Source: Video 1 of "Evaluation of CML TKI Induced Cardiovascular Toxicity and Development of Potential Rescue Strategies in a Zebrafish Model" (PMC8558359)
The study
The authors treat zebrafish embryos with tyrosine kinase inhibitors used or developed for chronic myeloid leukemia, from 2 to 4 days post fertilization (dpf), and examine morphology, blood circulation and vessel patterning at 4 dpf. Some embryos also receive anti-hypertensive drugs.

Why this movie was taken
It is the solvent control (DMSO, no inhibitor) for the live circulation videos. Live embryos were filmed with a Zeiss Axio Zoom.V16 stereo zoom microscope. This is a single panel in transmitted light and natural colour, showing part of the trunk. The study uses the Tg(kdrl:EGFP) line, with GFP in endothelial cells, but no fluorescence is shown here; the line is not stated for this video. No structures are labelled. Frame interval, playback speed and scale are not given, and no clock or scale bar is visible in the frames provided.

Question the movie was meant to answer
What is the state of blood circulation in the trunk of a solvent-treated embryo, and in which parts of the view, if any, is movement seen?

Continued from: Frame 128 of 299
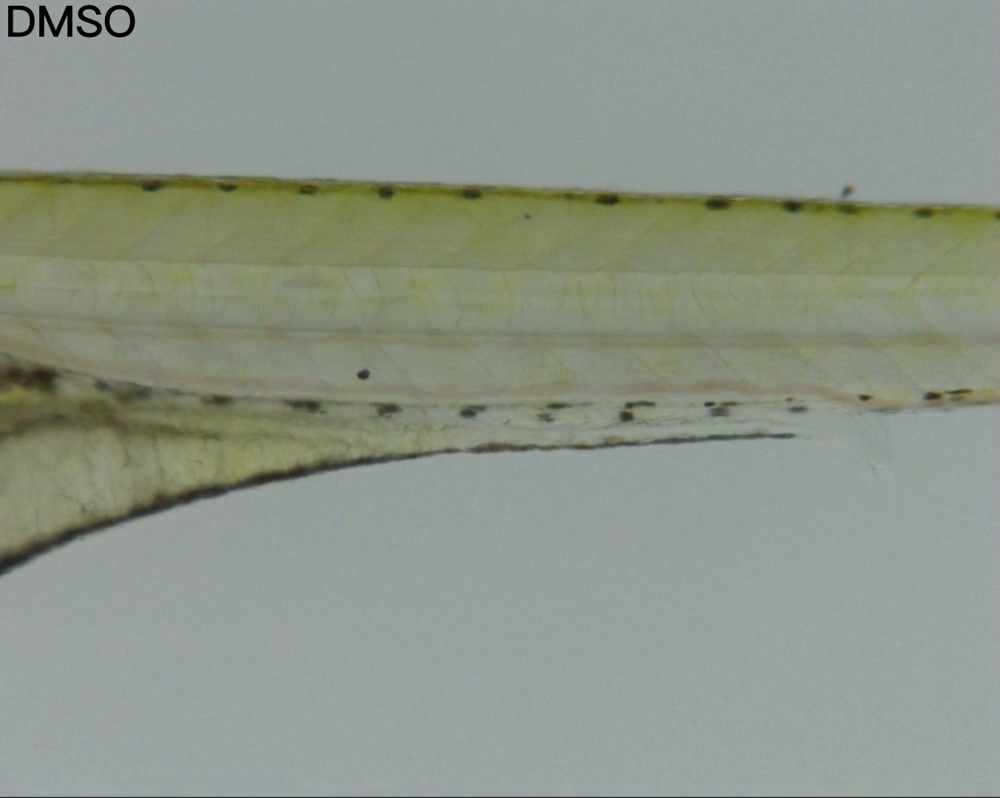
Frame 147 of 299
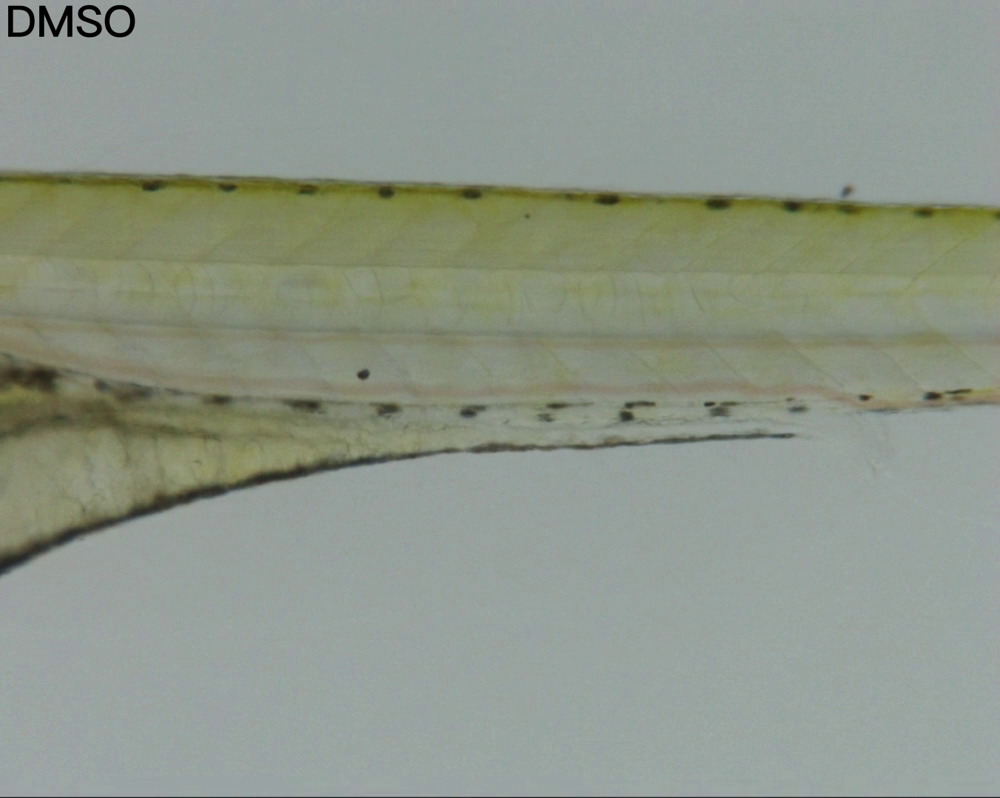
Venous return continues at about 0.3 of a segment per fresh image in the caudal vein and about half a segment over the hind gut. The vein becomes somewhat denser again at its bend over the vent by frame 147, probably because another group of red cells is arriving from the tail, though this one is too faint to follow as clearly as the last. The presumed aorta shows a weak tailward movement of its own, so the two axial vessels carry blood in opposite directions.

They remain separate columns along the visible trunk, with no broad reddish bridge between them. An abnormal direct connection between artery and vein could let blood bypass the smaller vessels; no large one is apparent, though a fine one would be missed at this magnification.

The gut fold over the yolk reaches its lowest position near frame 140, around one twentieth of a segment below where it began, and then stops sinking. The muscle and notochord do not follow it, so the movement belongs to the gut wall.

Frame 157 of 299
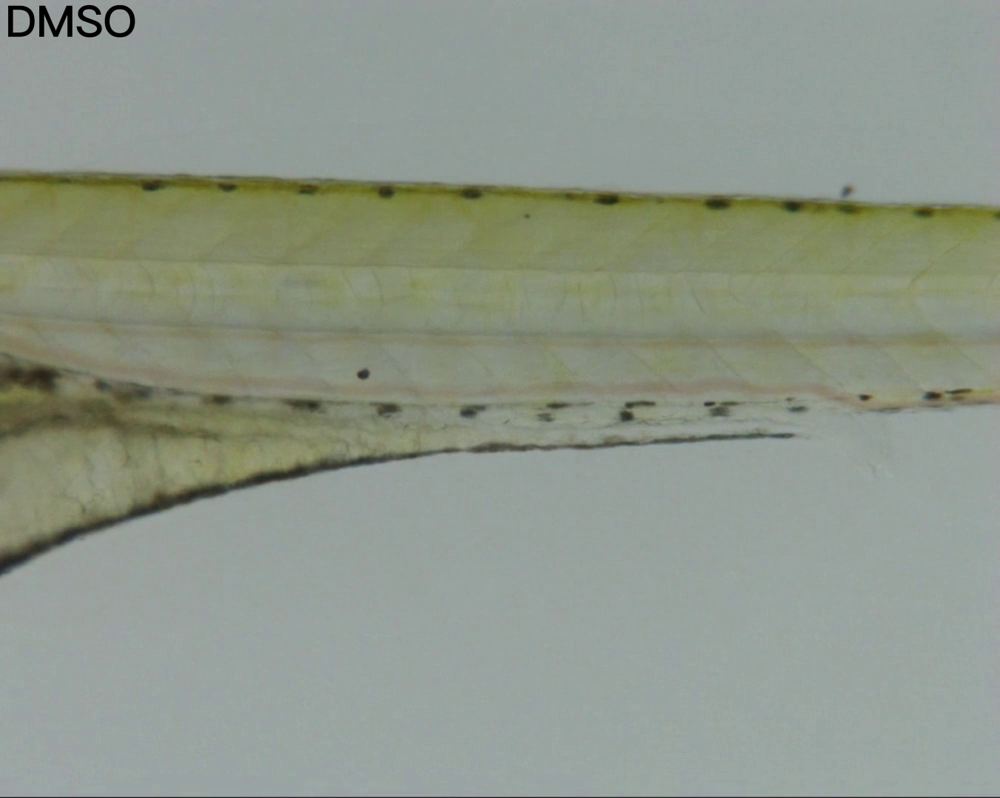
Blood continues toward the heart in the vein, with the pattern advancing about a quarter of a segment per fresh image in the caudal vein and about 0.4 above the hind gut. A repeated image near frame 151 makes the tracking coarser here, and individual steps are less clear than before.

A weakly pumping heart can leave red cells creeping along or rocking back and forth with each beat. The venous pattern instead keeps a net headward movement with no sustained reversal, which argues against such sluggish flow. It does not rule out a brief backward phase within each beat, because fresh images come too seldom to resolve one.

The intersegmental vessels still flicker more than the muscle beside them, and so does the aorta. The gut fold over the yolk stays near its lowest position, held ventrally rather than moving, while the vein above keeps its calibre. A lasting, mild contraction of the gut wall is a likely cause, and it does not impede return of blood.

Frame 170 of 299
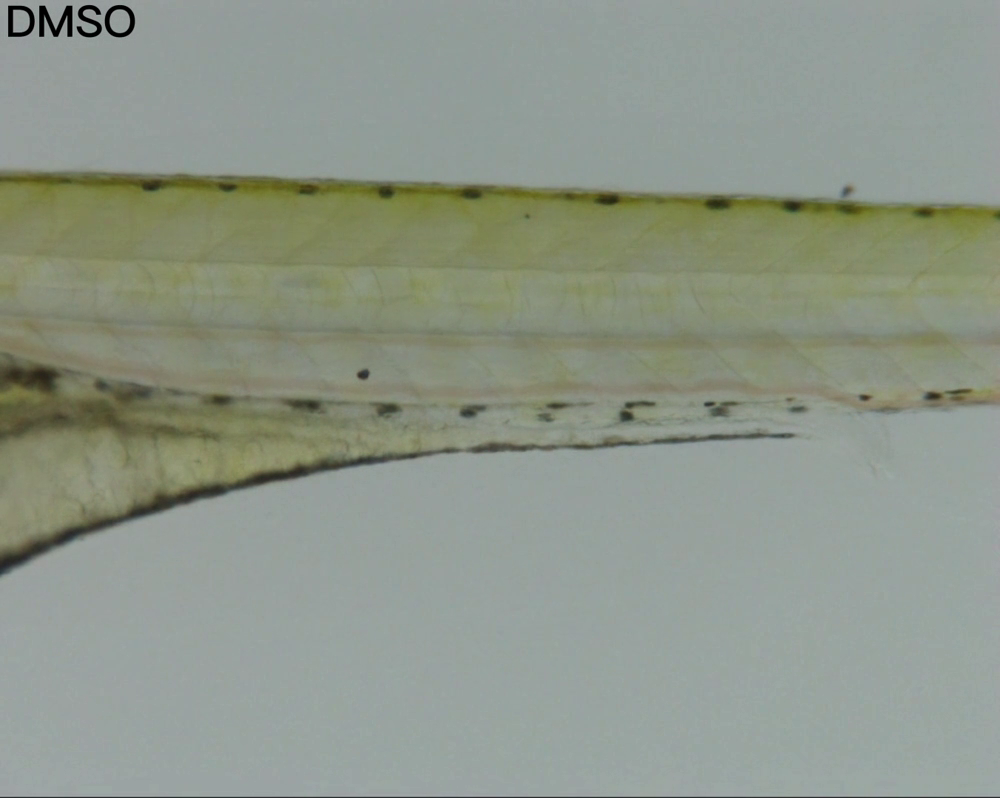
A paler, plasma-rich stretch enters the caudal vein from the tail at about frames 162 to 165 and begins moving headward. Above the hind gut the red-cell pattern advances about 0.6 of a segment per fresh image, twice its pace in the caudal vein, so venous return is continuous though its red-cell content varies.

The tissues these vessels serve look intact. The muscle blocks stay translucent with clear myosepta, and the curved outlines inside the notochord, probably its large vacuolated cells, keep their shape. Dying muscle usually turns cloudy, so nothing here suggests tissue breakdown in this solvent-treated larva. Healthy muscle alone would be poor evidence of flow, because zebrafish embryos survive for several days without circulation (PMC7554775), probably by taking up oxygen through the skin; the moving blood supplies that evidence directly.

The gut fold over the yolk remains low, with no further sinking.

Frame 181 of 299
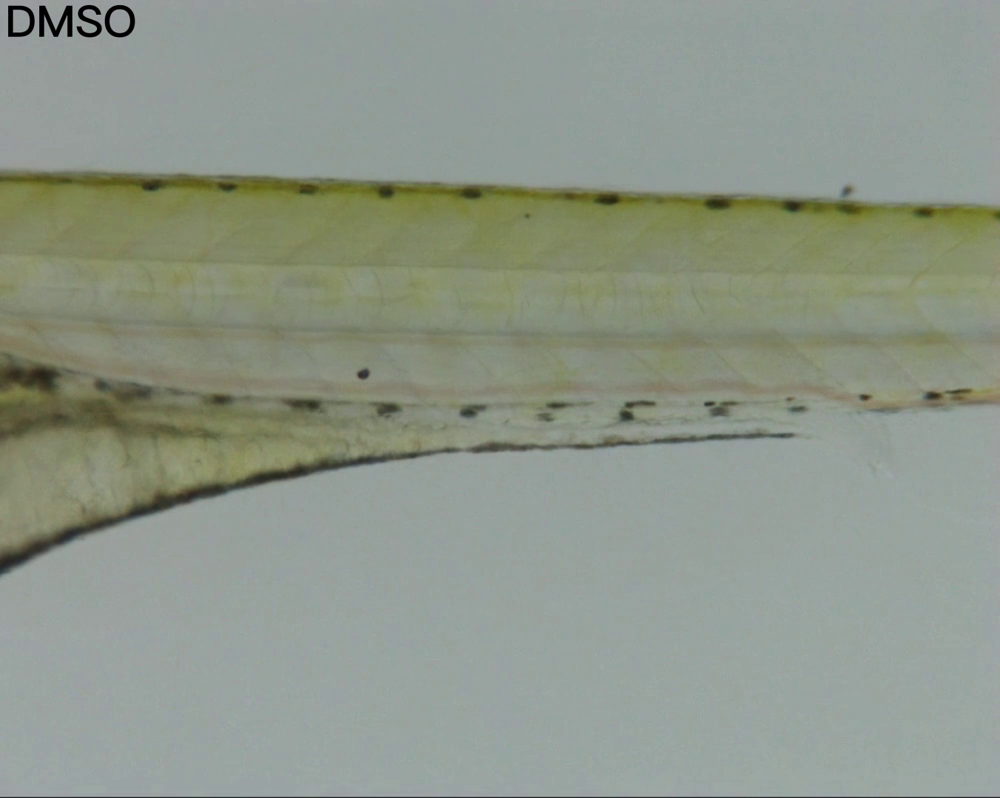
The pale stretch of blood reaches the vent bend near frame 180, which is why the vein looks paler there. It came from the tail along the caudal vein, so this is a passing plasma-rich part of the stream and not a loss of filling. The caudal vein's pattern advances about 0.2 of a segment per fresh image, somewhat slower than before.

An intersegmental vessel over the widest visible part of the yolk also shows passing cells. A paler and then a denser patch run down it ventrally, away from the spinal cord, from about frame 172 onward. Downward flow marks it as probably venous: in the zebrafish trunk about half of these vessels become veins that drain into the cardinal vein (PMC6737902). The finding extends perfusion from the two axial vessels into the segments.

Both axial vessels keep their course and calibre, and the body stays still. The solvent-treated larva therefore shows active return through at least one segmental vein and the main vein.

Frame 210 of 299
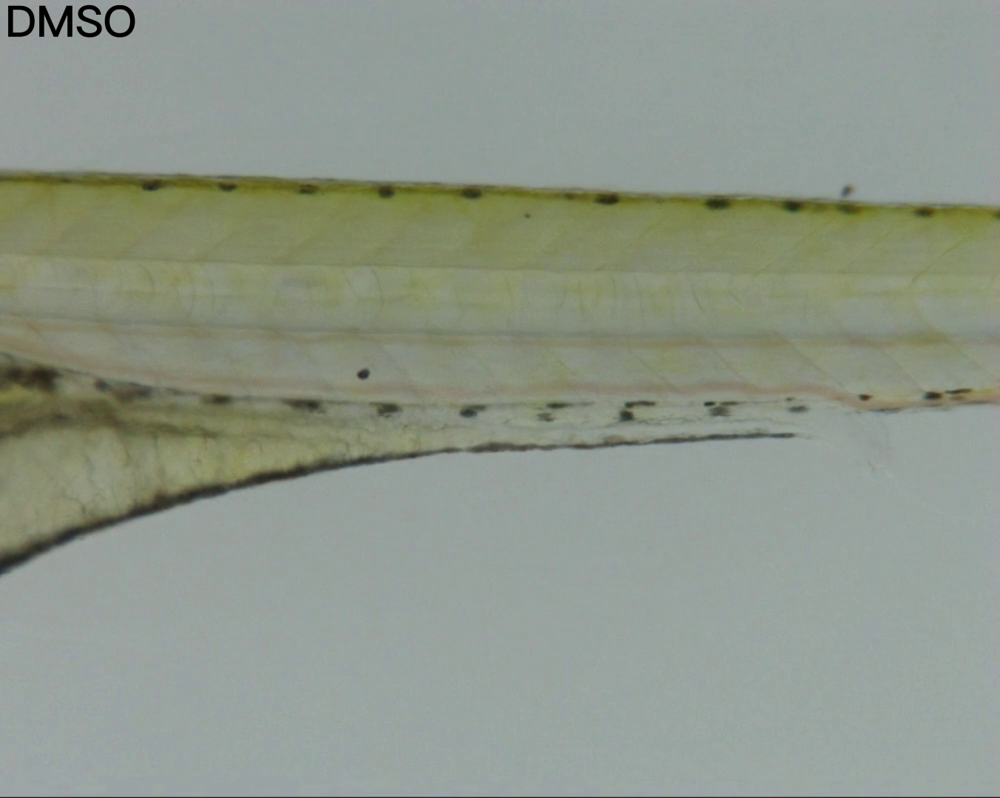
Venous blood still runs toward the heart, advancing about 0.55 of a segment per fresh image above the hind gut. In the caudal vein the stream becomes harder to follow, because its density is more even or changes too quickly, but denser blood has reached the bend by frame 210 and makes it pinker there. The presumed aorta flickers twice as strongly as static tissue, and its pattern drifts tailward by about a third of a segment per fresh image.

The bend lies over the last part of the gut, at the vent: the faint translucent folds just below and tailward of it look like the vent in the fin fold. The return vessel rises over the gut as caudal vein becomes posterior cardinal vein, a normal anatomical transition. Its calibre stays even through the bend, with no sign that the gut compresses it, and nothing visibly leaves the vent.

The gut fold over the yolk now begins to rise again. It recovers by about one hundredth of a segment or more over this interval, so the earlier dip was a reversible contraction and not a lasting displacement.

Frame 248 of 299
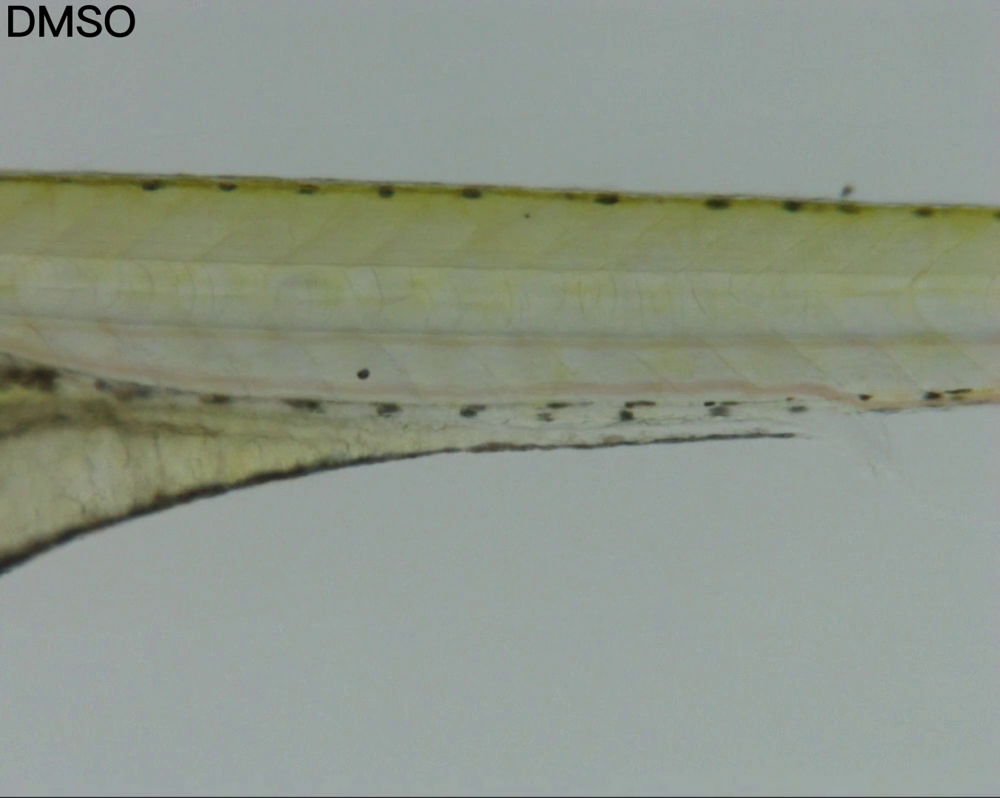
Another dense group of red cells travels through the caudal vein. It lies behind the vent bend at about frame 232, passes the bend near frames 238 to 241, and is about one segment farther headward by frame 247. The pattern advances 0.3 of a segment per fresh image in the caudal vein and about 0.55 over the hind gut, so the difference in pace between the two regions persists.

The presumed aorta is harder to follow. In healthy larvae red cells there can peak near 0.8 millimetres per second (PMC1955438), and they surge with each beat, so cells could cross a large part of a segment between fresh images. Its flicker, twice that of static tissue, fits passing cells even when no single direction stands out.

Two intersegmental vessels behind the vent keep flickering about 1.6 times as much as the muscle beside them. The gut fold over the yolk continues to rise toward its starting position, and the rest of the body stays still.

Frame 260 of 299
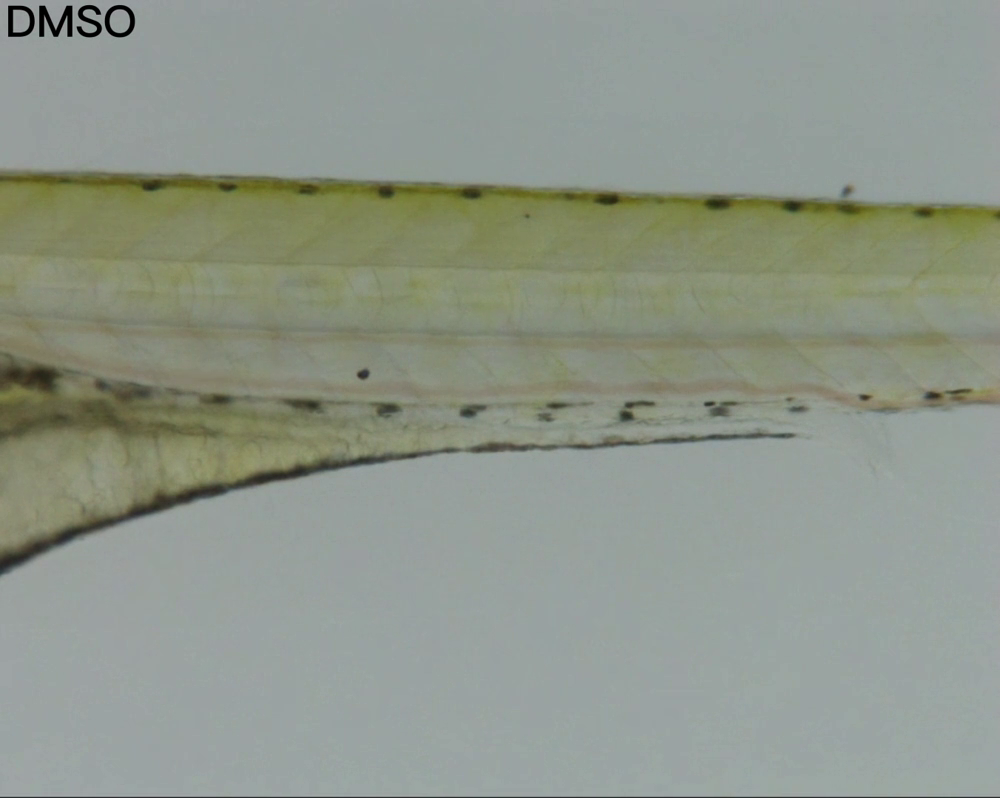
The dense group of red cells clears the vent bend and runs on above the hind gut, as the venous pattern advances about 0.3 of a segment per fresh image in the caudal vein and about half a segment over the gut. Some frames in this stretch repeat the same image, so the flow seems to pause at those moments, but the blood resumes with the next fresh image.

Segmental circulation is unusually evident. One intersegmental vessel above the yolk flickers nearly three times as strongly as neighbouring muscle, and one behind the vent about twice, probably because small groups of red cells are passing through vessels that usually carry them one at a time. The presumed aorta, their source, flickers twice as strongly as static tissue and its pattern shifts faintly tailward.

The gut fold over the yolk has nearly returned to its starting height. The small tint changes in the vein follow its blood content, since the water around the larva stays constant.

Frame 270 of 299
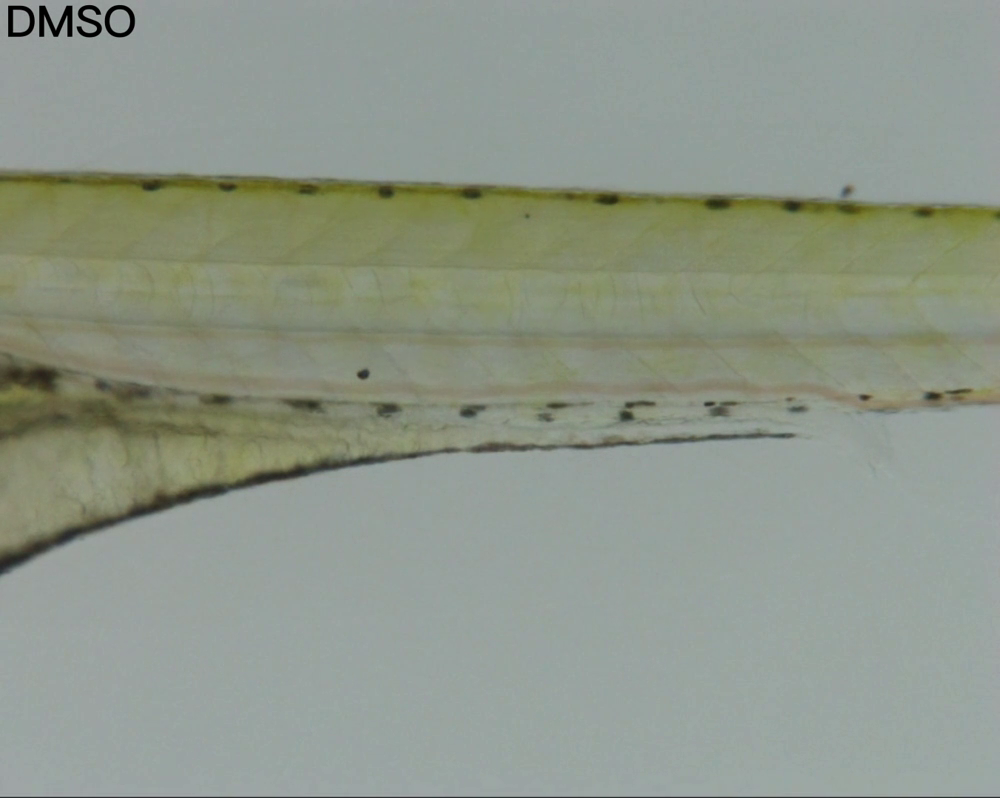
Venous return continues, with the pattern advancing about a quarter of a segment per fresh image in the caudal vein and over half a segment above the hind gut. Several frames here only repeat the previous image, so fewer steps are available than the frame count suggests and the estimate is rougher. A paler, plasma-rich stretch appears at the tailward end of the visible caudal vein at the end of the interval.

The caudal vein shows texture because larval blood is uneven, with cell-rich groups separated by plasma. Over the yolk that texture fades, probably because tributaries mix in and the faster cells blur together, so the smoother tint there does not mean that cells have stopped.

The intersegmental vessels above the yolk and behind the vent still flicker more than twice as strongly as the surrounding muscle. The muscle blocks and melanophores stay still, and the gut fold has almost settled back, so the movement that remains is mainly blood.

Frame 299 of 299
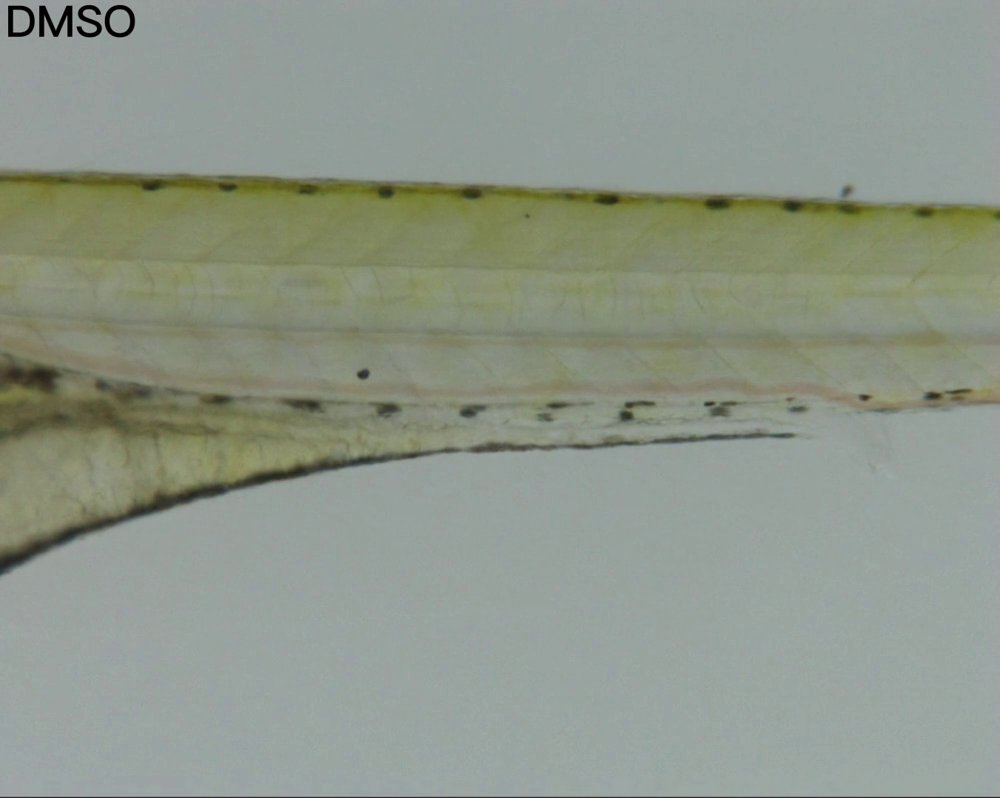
The trunk circulation ends the movie in active flow. The pale stretch that entered the caudal vein near frame 269 reaches the vent bend at about frame 287 and lies about one segment headward of it by frame 294. The pattern advances 0.3 of a segment per fresh image in the caudal vein and 0.6 over the hind gut, as it has since early in the movie. In the presumed aorta the pattern moves faintly tailward, by about a third of a segment per fresh image.

Intersegmental vessels complete the loop. Some carry their patterns dorsally and are probably arterial, while others, including one over the yolk, carry them ventrally and are probably venous. The vessel beside the spinal cord behind the vent is one of those with passing cells.

The gut fold over the yolk is back at about its starting height, so its slow dip was fully reversed. This solvent-treated larva therefore has perfused axial and segmental vessels in otherwise still, intact tissue, which is the baseline that the inhibitor-treated larvae should be compared with.

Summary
The larval trunk circulation is active throughout. Red cells stream headward in the vein: denser and paler stretches of blood enter the caudal vein from the tail, pass the bend at the vent and run on over the hind gut. The clearest dense stretches pass the bend near frames 42, 109 and 240, and pale ones near 90, 180 and 287. Between successive fresh images, which come about every third frame, the pattern advances about 0.3 of a segment in the caudal vein, 0.55 over the hind gut and roughly 0.65 over the yolk. Tributaries or a narrower channel probably cause that gain in speed.

The aorta shows a fainter tailward movement, about a third of a segment per fresh image; faster surges could be missed. Several intersegmental vessels carry cells, some dorsally and some ventrally. The body stays almost still, but a fold of the gut wall over the yolk sinks from about frame 77, is lowest near 140 and recovers by the end. Times can be given only as frame numbers, because the interval is unknown.

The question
The movie answers the question: blood circulation is active in the solvent-treated larva. Movement is seen along the caudal and cardinal vein, in the presumed aorta, in many of the intersegmental vessels in view and probably in subintestinal vessels on the yolk. Vein direction is firm; aortic direction is weaker but holds when the whole movie is pooled. The same measurements give similar axial flow in the study's imatinib (20 µM) movie and no vessel movement above background in its ponatinib (3 µM) movie, so they can tell flow from standstill. Changes in the vein's tint, such as pinker at 109 and paler at 128 near the vent, are passing blood, since the water stays constant. Heart rate and true speeds cannot be given: the heart is out of view, no beat was resolved, and scale and time are missing.

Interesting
The venous stream is strikingly uneven near the tail and smoother over the yolk. Uneven supply from tail vessels, followed by mixing as tributaries join, could explain this; a loss of contrast over the yolk could too. Labelled red cells filmed faster would separate these. My confidence in the unevenness is high, and in its cause low.

The gut fold moves about one twentieth of a segment and returns, while the muscle beside it stays still. Weak waves travelling tailward have been recorded in 4 dpf gut at about 1.4 cycles per minute (PMC8821699). This dip may be one, but a single cycle and unknown timing leave that open. Longer timed recordings would test it.

Melanophores line the dorsal and ventral stripes, and yellow pigment, probably in xanthophores, tints the dorsal trunk. In zebrafish, melanophores depend on Kit and xanthophores on Csf1r, kinases that several leukemia inhibitors also block, so pigment loss might report off-target action. I am confident of the pigment, less so of its value as a readout. Counting both cell types across doses, with kit and csf1ra mutants for comparison, would test it.

